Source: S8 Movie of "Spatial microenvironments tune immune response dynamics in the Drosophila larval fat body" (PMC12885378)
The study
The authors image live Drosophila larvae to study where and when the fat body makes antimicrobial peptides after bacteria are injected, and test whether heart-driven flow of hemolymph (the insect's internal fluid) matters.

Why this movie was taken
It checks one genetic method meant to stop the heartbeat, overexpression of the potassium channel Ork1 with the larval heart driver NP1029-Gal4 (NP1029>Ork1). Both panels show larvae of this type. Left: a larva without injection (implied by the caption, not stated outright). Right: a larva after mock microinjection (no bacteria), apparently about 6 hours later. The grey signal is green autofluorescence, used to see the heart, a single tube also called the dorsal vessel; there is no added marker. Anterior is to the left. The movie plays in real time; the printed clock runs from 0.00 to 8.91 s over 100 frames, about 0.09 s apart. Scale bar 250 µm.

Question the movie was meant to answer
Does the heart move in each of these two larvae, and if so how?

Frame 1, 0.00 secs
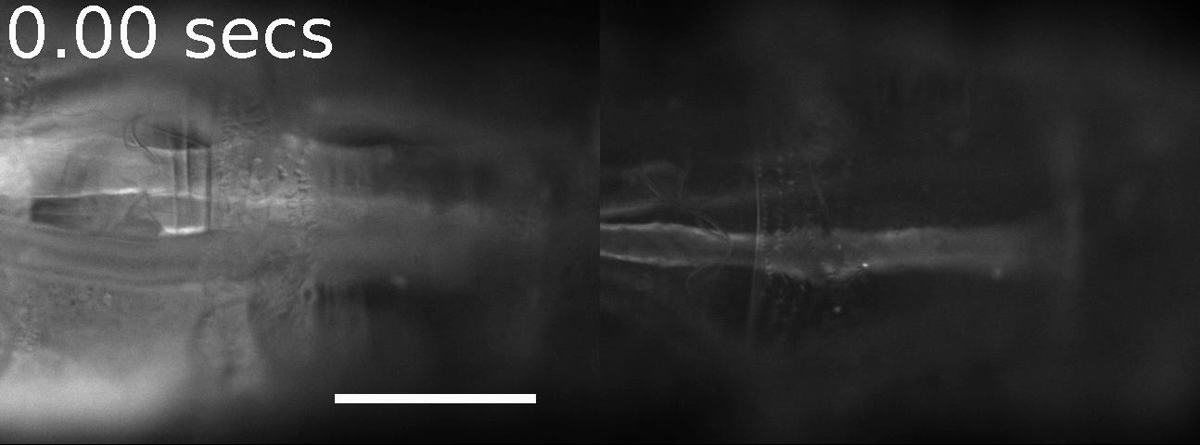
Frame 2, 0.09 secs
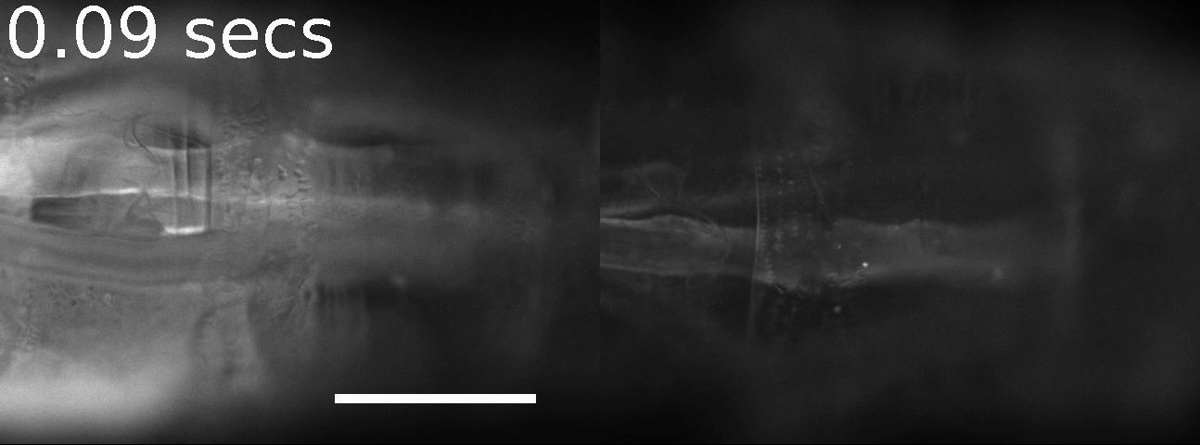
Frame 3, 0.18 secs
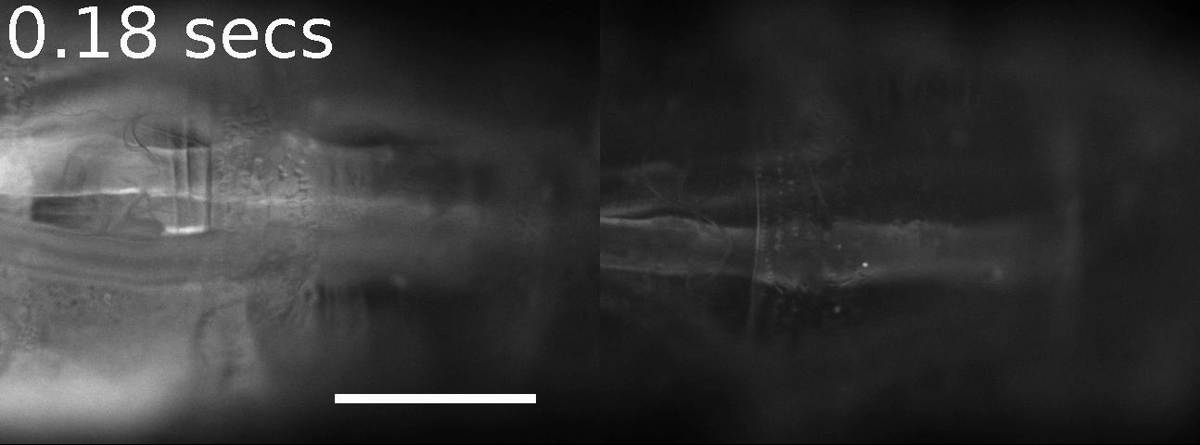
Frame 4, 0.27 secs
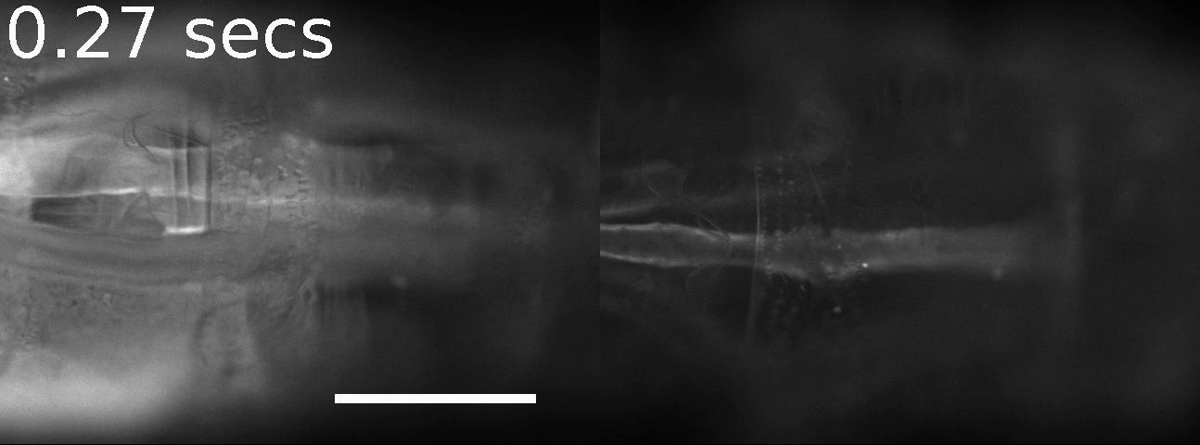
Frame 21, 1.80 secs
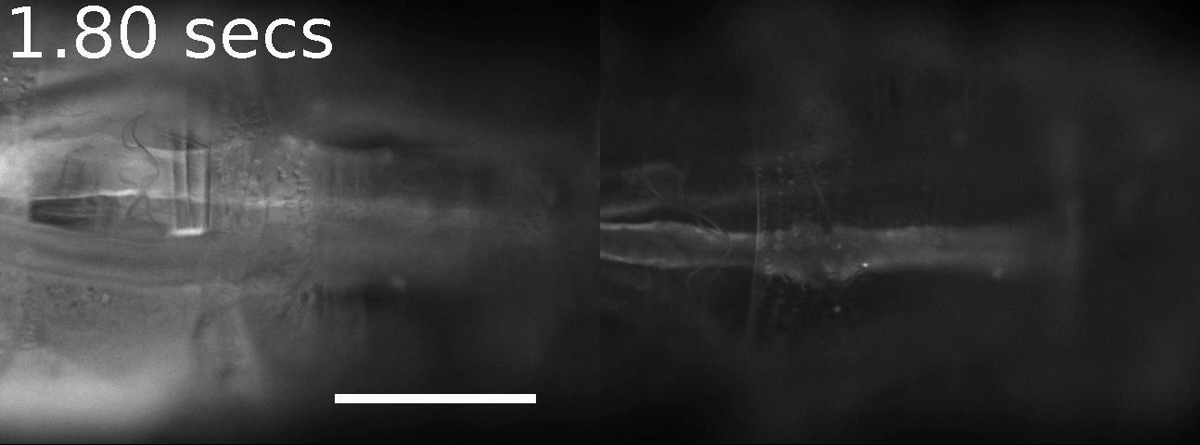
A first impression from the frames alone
Full-strength, regular beating in a heart expressing the potassium leak channel meant to stop it. Frames show the tube going from about 37 to 56 µm and back roughly 35 times, near 3.9 per second, with no run-down, while cuticle spots stay fixed. A leak that partly worked should give long pauses, skipped beats or shallow contractions, and none are seen. The absence of an intermediate state is the odd part. Inference: either the leak is almost absent in this animal, or other currents (pacemaker, calcium, leak downregulation) have fully compensated. Injection, wounding or altered hemolymph potassium might also have released a silenced heart, but one larva per condition cannot show that. All-or-none escape would matter for any experiment that assumes arrest after injection.

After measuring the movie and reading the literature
Silenced fly heart beats steadily after mock injection
In one fly larva carrying a potassium channel meant to stop its heart, the heart beats about four times a second without a missed beat after a mock injection, which the source paper already reports as an unexplained restart.

What this movie cannot test comes first. It holds one uninjected and one mock-injected larva, with no film of the same animal before and after, no ether-only or handling-only control, and no measure of Ork1. Cause and mechanism are therefore untested.

The larval fly heart is a muscular tube that paces itself. Overexpressed Ork1, a potassium leak channel, should hold its cells too negative to fire. The first reader saw a strong regular beat in the mock-injected larva, and it is there. Seven of seven positions along the tube pulse at 3.93 Hz. Thirty-four contractions were counted inside the film, and all 33 intervals are two or three frames: no pause, no dropped beat, no shallow beat at the two positions counted. The rhythm is in 81 of 95 heart tiles and 0 of 114 background tiles. In the uninjected larva it is in 0 of 150 tiles, while an artificial beat of matching size is found in 125 of 150; a tiny beat, below about 1 um, could be missed. The frame rate alone does not exclude 7.2 Hz, though the paper gives about 4 Hz as normal, and 'full-strength' has no matched reference.

The same test finds the wild-type beat in S4 (113 of 189 tiles). It finds nothing in the myosin-knockdown larva, but that zero carries no weight: the animal moves so much that a full-size artificial beat was recovered in only 2 of 160 tiles.

The reader's deduction goes too far. One late time point in one animal cannot show an all-or-none switch. The authors describe onset from about 3 h and steady beating in most larvae by 6 h, which allows gradual recovery and argues against simple driver failure, though this individual may still be one that never stopped. Lost Ork1 activity or compensation are both fair inferences from a steady beat; nothing here separates them. Bacterial products are not required, since mock injection suffices. Ether, handling, age and temperature are not separated from puncture.

The finding is in the source paper: Results, Methods and two captions say the arrested heart restarts, mechanism unknown. The authors dropped Ork1 for this reason. The response letters, read in full, do not mention it. S9 Fig itself was not available. Nearest outside paper opened: PMC12386602, where Hand>ORK1 larval hearts beat faster on average than UAS-ORK1 controls, but without arrest or restart. What is new is only a rate, a count of regular beats and a detection limit, from one animal each.

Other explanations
1) Escaper or driver failure, never arrested (about 0.2). For: one animal, steady beat, and siblings with a heartbeat at injection in the S9 cross. Against: authors report return in the majority of larvae.
2) Mislabelled panel or genotype (about 0.05). No evidence either way.
3) Given a restart, ether, handling, age or temperature rather than puncture (about 0.3 of that 0.75). Batches were etherised 2 min 15 s before injection and ether was also used for imaging; most experiments used 18 C storage, and Gal4 is weaker in the cold (established knowledge). Not separable.
4) A bacterial product closing the channel: not required, since mock injection also restarts it.
5) Immediate potassium change from injected fluid: unlikely (inference). A 300 um droplet is about 14 nl (diameter), dilution would favour arrest, and the effect takes about 3 h.
6) Compensation by other currents versus loss of Ork1 expression or conductance: untested. The reader's 'no intermediate, so all-or-none' does not follow from one late time point; onset at 3 h and steady by 6 h allows gradual recovery.
7) Imaging artefact: excluded for the existence of the beat (still cuticle, drift at most 0.15 px, 0 of 114 background tiles); an alias would change only the rate.

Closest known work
Nearest: PMC12885378 (opened), the same event in text, Methods and captions; left over are only the numbers for the beat.
PMC12386602 (opened): Hand4.2>UAS-ORK1 early third-instar larval hearts beat, on average faster than UAS-ORK1 controls, n=10 per strain, in dissected larvae. Same: an ORK1-expressing heart that beats. Differs: other driver and stock, no prior arrest, no restart.
PMC5362267 (opened, passages): cites Lalevee 2006, ORK1 tunes slow diastolic depolarisation in the larval heart; no restart in those passages. Lalevee 2006 not opened.
PMC11943570, PMC9779748 (abstracts only): LPS acts on K2P channels of larval muscle; fast, needs LPS, not heart.
PMC12594744 (abstract only): infection slows mosquito hearts, the opposite direction.

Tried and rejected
Against my reading or uninformative: (a) the S4 Mhc-RNAi zero, first taken as a clean negative control, fails its own sensitivity test (2 of 160 tiles with a full-size artificial beat) and is withdrawn; (b) wave direction, to break the 3.9/7.2 Hz ambiguity: the two lag measures disagree; (c) in the left panel +/-0.6 um motion was found in only 2 of 150 tiles and +/-0.3 um in none, so a tiny beat is not excluded; (d) S5 and S7 as rhythm controls: uninformative, even with a working heart in S5; (e) posterior width traces leave 17-34% of variance unexplained. The 3.25 Hz side peak is where the second harmonic of 3.93 Hz would alias (inference). Slow left-panel peaks near 1.1-1.2 Hz do not pass after high-pass filtering. The supplied kymograph's 1-second pattern is the printed clock digits. Nine searches found no other report of an Ork1 heart restarted by injury; they match titles and abstracts only.

